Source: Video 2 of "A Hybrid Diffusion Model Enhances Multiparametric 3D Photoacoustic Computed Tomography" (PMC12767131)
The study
The authors image live animals and a human palm with a 1024-element hemispherical ultrasound array, and test whether a neural network can recover full-array images from data taken with fewer elements.

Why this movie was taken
It belongs to the dynamic contrast tests, in which the dye indocyanine green (ICG) is injected into a rat and the kidney is imaged over time. No label in the frames names the organ; this comes from the text. Four panels, left to right: 1024 full (all elements, the reference); 128 cluster (128 neighbouring elements only); 128C scratch (network output, trained without pretraining); 128C transfer (network output, pretrained on another element layout, then fine-tuned). Colour is normalised photoacoustic amplitude, blue (min) to yellow (max), reporting light absorption by blood and ICG. Figure images of this experiment are maximum amplitude projections. The printed clock runs from 0.00 to 47.60 s. Injection time, wavelength and scale are not given for this movie; a single volume is 12.8 mm wide.

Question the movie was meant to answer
How does the signal in and around the kidney change over time, and how do the four panels compare in structure and in time course?

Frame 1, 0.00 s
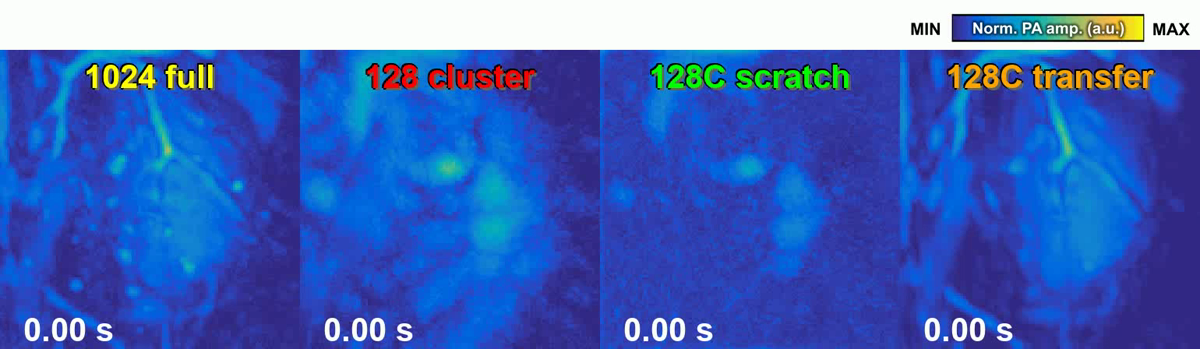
The rat kidney is a dense vascular bed: the renal artery feeds branching arteries, glomeruli and capillaries around the tubules, and veins drain it. It normally takes a large share of cardiac output, so dye in the blood should reach it within seconds of an intravenous injection. Haemoglobin supplies the native absorption; ICG adds to it. In other work ICG binds plasma proteins, mostly stays in vessels, is scarcely filtered by glomeruli and is cleared by the liver. A rise here would therefore report dye-laden blood filling the tissue rather than urine formation, and its timing tests whether each reconstruction preserves the physiology.

At the start, the tissue absorbs weakly against the full scale, consistent with blood before much dye arrives, though the injection time is not given. In the full-array reference, a strongly absorbing vessel forks at the edge of a diffuse oval region, probably the kidney. As a projection, the image could overlay body-wall vessels on the organ. The pretrained network recovers the fork and oval but few of the reference's scattered puncta, which could be small vessels or artefacts. The 128-element cluster blurs the vessels and organ into a few broad patches, as the close-up shows, and the scratch network largely keeps those patches without restoring the vascular tree.

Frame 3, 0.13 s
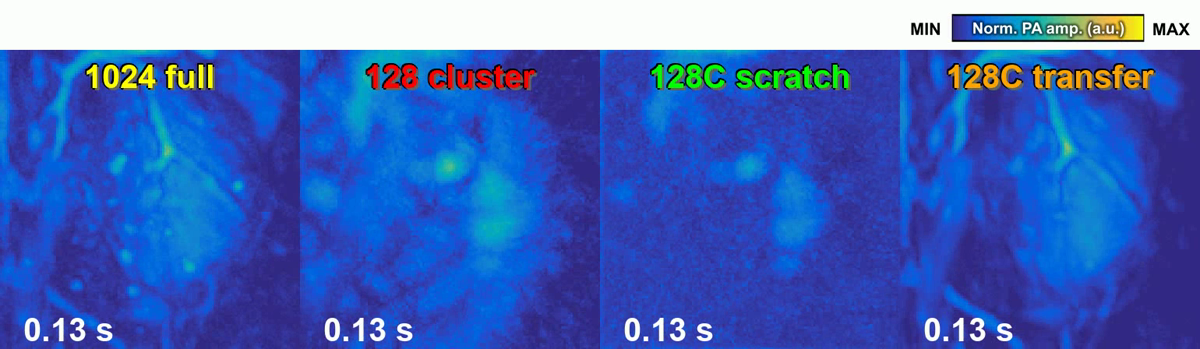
The kidney and its vessels hold steady: in the full-array reference, the forked vessel and the oval, presumed renal tissue absorb about as they did at the start. This interval is shorter than one heartbeat at typical anaesthetised-rat rates (roughly 5 to 7 beats per second), so blood has had little time to carry new dye through the renal bed. The frames still cannot tell whether dye has yet to arrive or is already present at a steady low level.

The reference tissue does not shift noticeably, so breathing has probably not moved the organ much between these frames. The grainier background and altered patch edges in the 128-element cluster and scratch outputs have no counterpart in the reference, so they more likely reflect noise from sparse detection than a change in perfusion. The pretrained output keeps the fork and oval stable, but a steady scene does not yet test whether it follows dye kinetics.

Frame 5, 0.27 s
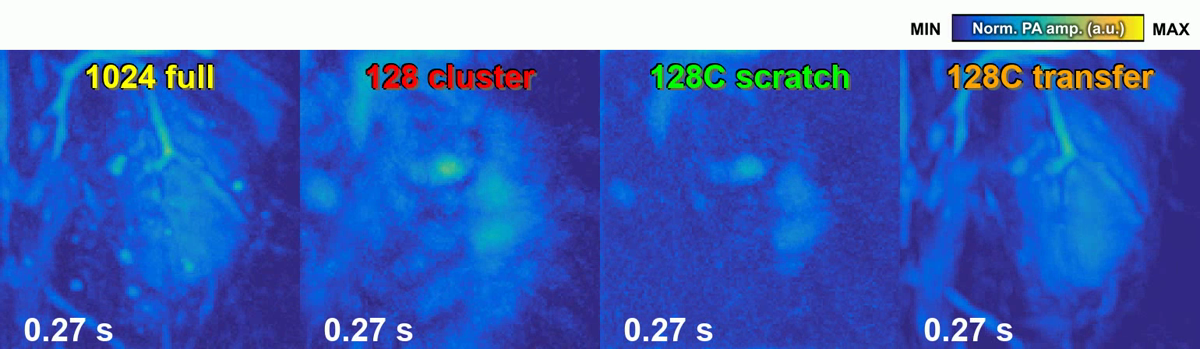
The kidney shows no clear rise in dye: in the full-array reference, the presumed renal tissue absorbs about as it did at 0.13 s. What does change is local. The strongest spot at the vessel fork weakens, while the branch heading away from the oval and a small structure beside it stand out more. A wave of incoming ICG would be expected to raise the trunk and its downstream bed, so slight breathing or pulse motion carrying vessels through the imaged depth is more likely, though one interval cannot separate these from fluctuation.

The pretrained output reproduces the weaker fork and clearer side branch. In the 128-element cluster and the scratch output, a patch near the fork extends the same way, so the change is probably in the acoustic data and not invented by the network. The pretrained network therefore seems to follow small frame-to-frame changes, but its tracking of dye kinetics remains untested.

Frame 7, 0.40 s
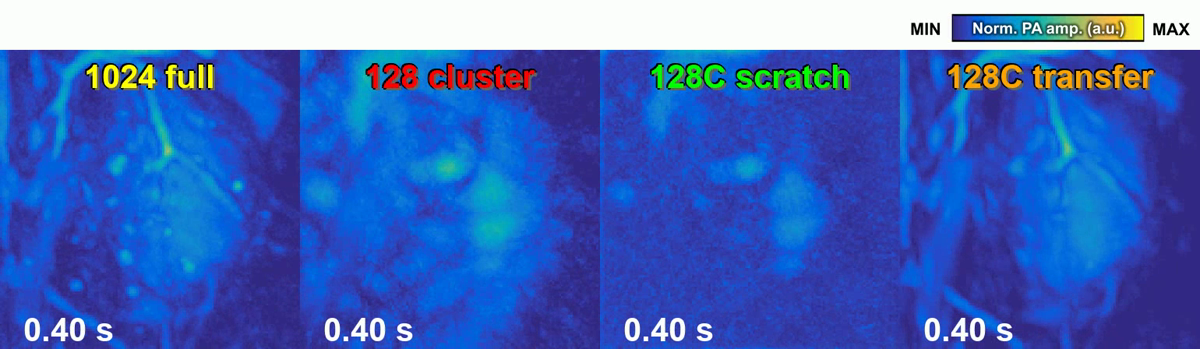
The kidney's vessels return towards their earlier state, with no dye wave visible. In the full-array reference, the spot at the vessel fork strengthens again and the side branch recedes, while the presumed renal tissue absorbs about as before. ICG entering the blood would be expected to build up over successive frames and spread into the tissue, so this quick reversal weakens a dye explanation further. A brief breathing movement that shifted the vessels and then let them settle fits better, though measurement fluctuation remains possible. Heartbeat is hard to judge, because frames 0.13 s apart sample only about once per beat at typical rat rates.

The pretrained output also regains the fork's strong spot, so it follows the change in both directions. In the 128-element cluster, and less clearly in the scratch output, the patches over the kidney become slightly stronger and closer together. The reference tissue shows no matching rise, so this should not be read as increased perfusion.

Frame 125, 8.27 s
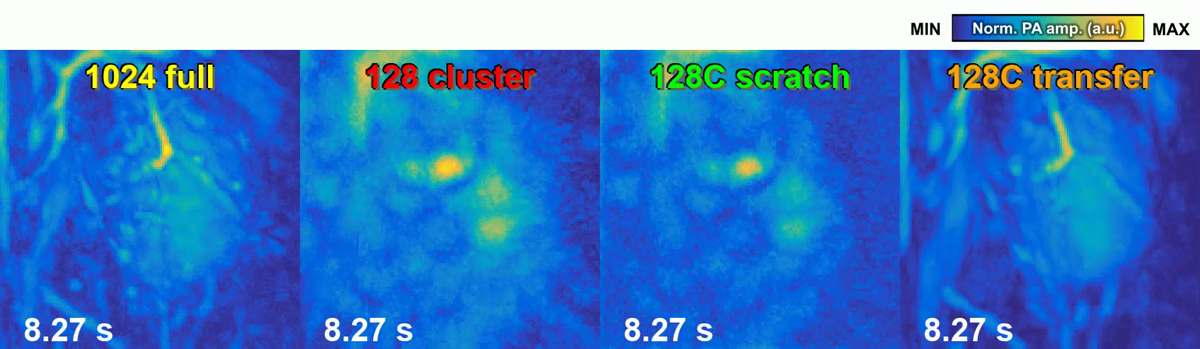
Dye-laden blood has reached the kidney, and the renal tissue is filling ahead of the large vessels beside it. In the full-array reference, the presumed renal tissue starts to rise near 7 s and has made about 90% of its rise by 8.27 s. The forked trunk, and the vessel crossing the far corner of the field, gain more in absolute terms but are only about halfway up. A feeding artery should fill before its tissue, so the fork is probably not the renal artery; a vein, or a vessel of the body wall, fits better.

Another vessel filled earlier still. A long vessel running beside the kidney brightened abruptly at 6.3 to 6.4 s, about 1.5 s before the renal tissue was half filled. It could be a vein such as the vena cava carrying the injected dye towards the heart, although the injection route is not given. A syringe symbol, shown from about 6.5 to 8.0 s, marks the injection but not its exact start, since this vessel had already risen.

The pretrained output follows the early vessel and the kidney-first order. The cluster shows the early vessel only as broad patches and the scratch output barely at all; both concentrate the later gain in blurred patches.

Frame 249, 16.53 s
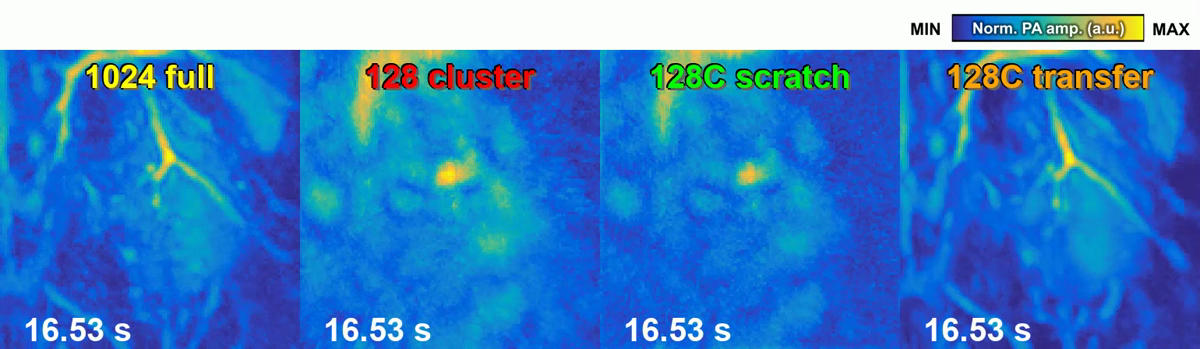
The vessels around the kidney have just passed their dye peak, while the presumed renal tissue holds nearly steady. In the full-array reference, the fork's trunk and the vessel crossing the far corner peaked at about 11 to 12 s and by 16.53 s have given back roughly 15% of their rise; the renal tissue has given back only about 5%. This fits a bolus passing its peak and mixing into the blood, with the kidney's high flow having filled its capillary bed early.

A long branch from the fork now absorbs strongly along the oval's margin, and a beaded side branch stands out. The long branch stepped up near 10.9 s and stayed up, but the fork and nearby kidney took a lasting new position at about the same time, so both late filling and repositioning probably contribute. The diffuse tissue beyond the oval behaves differently: it has risen slowly to more than three times its starting level and shows no peak yet.

The pretrained output recovers the branches; its tissue beyond the oval lagged the reference at 10 to 13 s but has caught up. The cluster and scratch outputs show mainly a blurred spot at the fork, and their kidney patches fade more than the reference tissue does, so that fading overstates dye loss.

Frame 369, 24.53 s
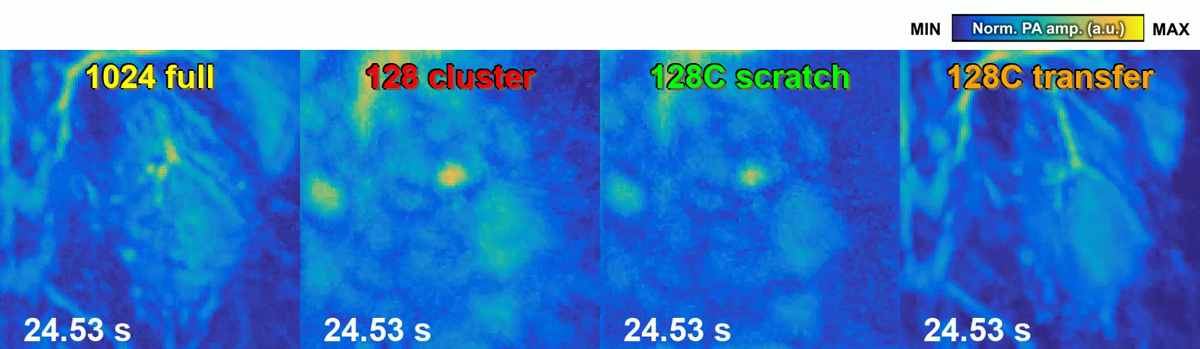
Dye is leaving the vessels around the kidney, but the fork's sudden weakness in this frame is not part of that loss. In the full-array reference, the fork and long branch absorbed strongly 0.13 s earlier, too short a time for dye to clear, so motion fits. The weak state recurs about every 0.4 s in this stretch. Isoflurane-anaesthetised rats in other work breathe about once and beat about five times per second (PMC5668264), so this is either unusually fast breathing or a heartbeat undersampled by frames 0.13 s apart.

Beneath the motion, the trunk and the vessel crossing the far corner have kept only about 60% of their peak rise, and the renal tissue about 80%. The fork and kidney shifted again near 23.5 s, which explains part of the trunk's loss, but the corner vessel hardly moved and fell as much. The long branch keeps about two thirds of its rise, which supports real dye filling. The diffuse tissue beyond the oval and tissue at the opposite margin absorb more than at 16.53 s, so they gain while the vessels lose.

The pretrained output overstates the motion dip but draws a more continuous trunk than the reference. The cluster's smoother kidney patch varies with motion; its patch at the opposite margin follows the slow gain there.

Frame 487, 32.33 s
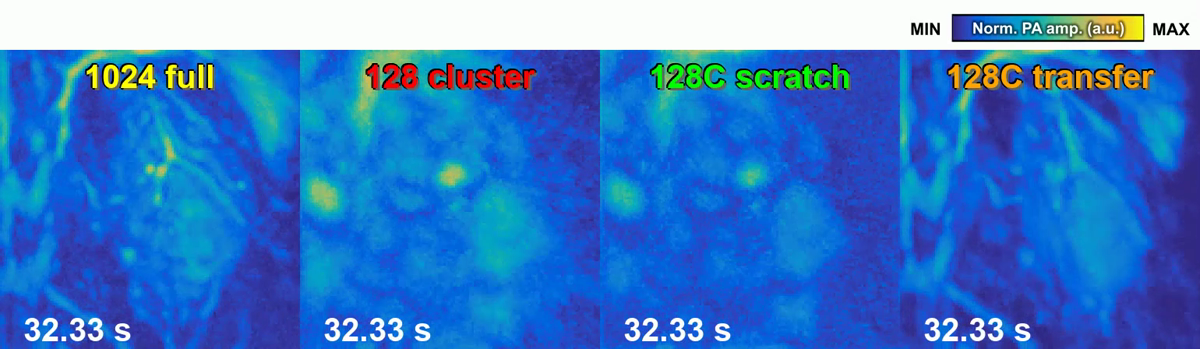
Dye continues to leave the vessels while two nearby tissues gain it. In the full-array reference, the trunk and the vessel crossing the far corner have lost nearly half of their peak rise by 32.33 s, and the presumed renal tissue keeps a little under 80%. The slower fall in the kidney may reflect the early filling and large blood content of its capillary bed; nothing here suggests filtration. The fork's abrupt weakness in this frame is separate: it was strong 0.13 s earlier, and ICG cannot clear that fast, so motion explains it.

The diffuse tissue beyond the oval absorbs more than at 24.53 s in a similar weak phase, and tissue at the opposite margin has also risen. Gain in tissue during loss from vessels suggests dye moving out of plasma. Liver would do this, since hepatocytes take ICG up through membrane transporters (PMC8646094), but a slowly filling vascular bed is possible and the frames identify neither organ.

The pretrained output catches the dip but overstates it, fading the trunk and blurring beads that the reference keeps distinct. The cluster and scratch outputs cannot resolve the vessels, and they barely show the tissue beyond the oval, yet a patch in each follows the slow rise at the opposite margin.

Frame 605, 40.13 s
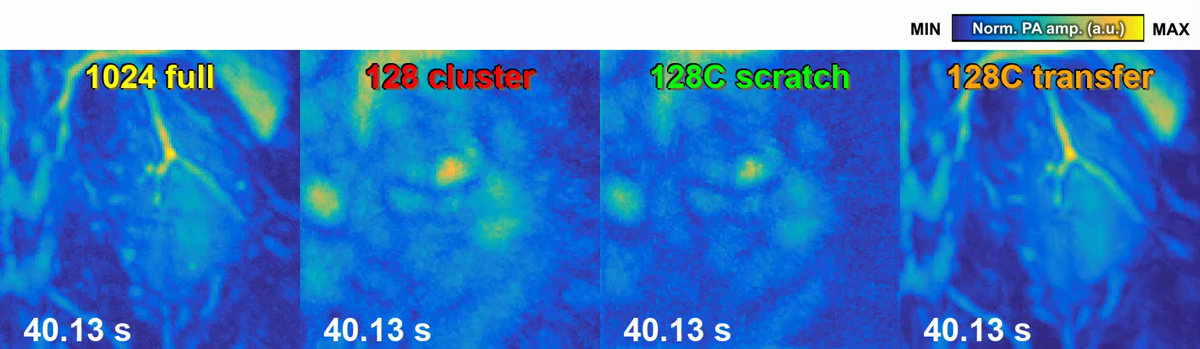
The vessels around the kidney have now lost about half of their peak dye signal, while the tissue beyond the oval keeps gaining. In the full-array reference, the fork and long branch are sharply drawn again, so the sudden drop at 32.33 s was motion. Yet the trunk and the vessel crossing the far corner stand lower than at the same motion phase earlier, and the presumed renal tissue keeps roughly three quarters of its rise. Falling plasma dye explains this better than motion, because the corner vessel hardly moves.

The tissue beyond the oval absorbs clearly more than at 32.33 s, and tissue at the opposite margin also continues to rise. Continued gain beside falling vessels favours uptake, such as by liver hepatocytes, over simple blood filling, but neither the organ nor the process is identified.

The pretrained output follows the rise and the restored fork. At 39.87 s, however, it weakens the fork and trunk although the reference keeps both strong, so it can report a motion dip that the reference lacks. The cluster and scratch outputs capture the slow rise at the opposite margin as a blurred patch. Beyond the oval the cluster has begun a faint late gain, which the scratch output misses.

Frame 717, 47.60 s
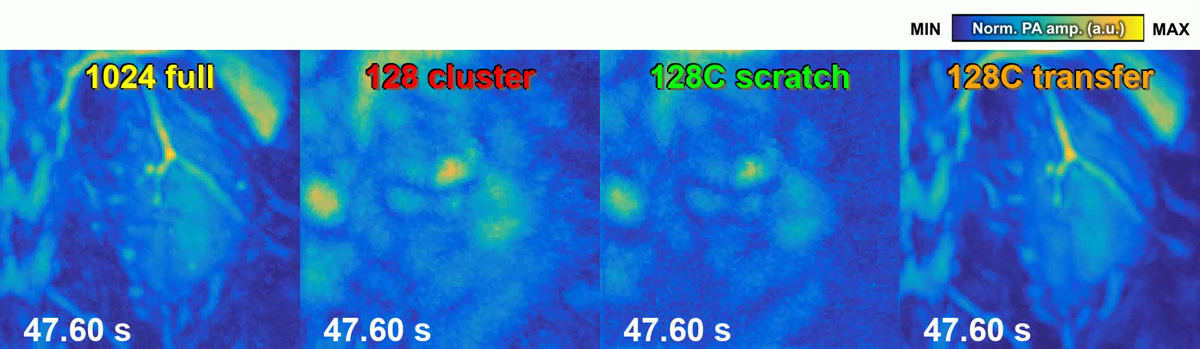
Dye has been partly lost from the kidney's surroundings by 47.60 s, roughly 41 s after it first appeared. In the full-array reference, the trunk and the vessel crossing the far corner keep only about 40% of their peak rise, the fork somewhat over half and the presumed renal tissue about 70%. The decline is smooth through many motion cycles, so it is partial washout. Losing half of the vessel rise took about 30 s, faster than the 2 to 3 min plasma half-life measured in humans (PMC6526294). Mixing of the bolus therefore probably adds to hepatic clearance, although rat and human rates may differ.

The diffuse tissue beyond the oval and the tissue at the opposite margin are still rising, with no plateau in the reference. Gain against falling vessels strengthens the case for uptake from plasma, as by hepatocytes, but a slowly exchanging vascular bed is not excluded.

The pretrained output preserves the vascular tree and its decline, but its tissue beyond the oval has levelled off while the reference climbs. The cluster and scratch outputs still merge vessels into patches. Their patches decline over the vessels and rise at the opposite margin, so they keep much of the time course without the anatomy.

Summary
The kidney takes a large share of cardiac output, so intravenous ICG should reach it within seconds. In other work the dye binds plasma proteins and is eliminated by the liver alone, through uptake into hepatocytes (PMC8646094), so a rise in the kidney mainly reports dye-laden blood.

In the full-array reference, blood absorbs weakly at first. A long vessel beside the kidney brightens abruptly at 6.3 to 6.4 s, perhaps a vein carrying the injected dye. The presumed renal tissue follows and has made about 90% of its rise by 8.27 s, when the forked vessel and a separate vessel are only about halfway. These vessels peak at about 11 to 12 s and then decline, keeping about 60% of their rise at 24.53 s and 40% at 47.60 s; the renal tissue keeps about 70%.

Tissue beyond the oval, and tissue at the opposite margin, gain signal slowly and are still rising at the end. The fork's brief drops, as at 32.33 s, reverse too fast for washout and probably reflect motion.

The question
Largely answered in relative terms. In the reference, renal tissue fills first, the large vessels peak about 3 s later and partly wash out, and two neighbouring tissues accumulate signal. The pretrained output resembles the reference closely (median pixel correlation about 0.96) and follows the order and decline. It omits puncta at 0.00 s, exaggerates motion dips at 24.53 and 32.33 s, adds one at 39.87 s, and levels off in the tissue beyond the oval while the reference climbs.

The cluster and scratch outputs match the anatomy poorly (about 0.5) and blur vessels into patches, yet they retain the rise and decline, and the slow gain at the opposite margin. The tissue beyond the oval is faint and late in the cluster, which the kymograph also crosses from roughly 33 s, and absent from the scratch output. Amplitudes are read from a normalised display, so absolute dye levels and renal function remain unmeasured.

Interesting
First, renal tissue fills about half a second before the forked vessel. A renal artery should lead its tissue, so the fork may be a vein or a body-wall vessel; it shifts with the nearby kidney, which slightly favours the vein. I have high confidence in the order and moderate confidence in the interpretation. Oxygen saturation at two wavelengths, or tracing the vessel in the full volume, would test it.

Second, two tissues keep gaining signal while the vessels lose it. Hepatocyte uptake would do this, but so could slow exchange in a vascular bed; I have high confidence in the gain and low to moderate confidence in the cause. Anatomical registration, a hepatic uptake inhibitor and a purely intravascular dye would separate them.

Third, the fork weakens and recovers about every 0.4 s in long stretches. Breathing in isoflurane-anaesthetised rats is nearer once per second and the heartbeat nearer five (PMC5668264); five beats per second, sampled every 0.13 s, would appear as 2.5. Fast breathing or undersampled heartbeat could therefore produce it. I am confident that this is not dye clearance, but unsure of the driver. Simultaneous ECG and respiratory recording, with a brief breath-hold, would identify it.

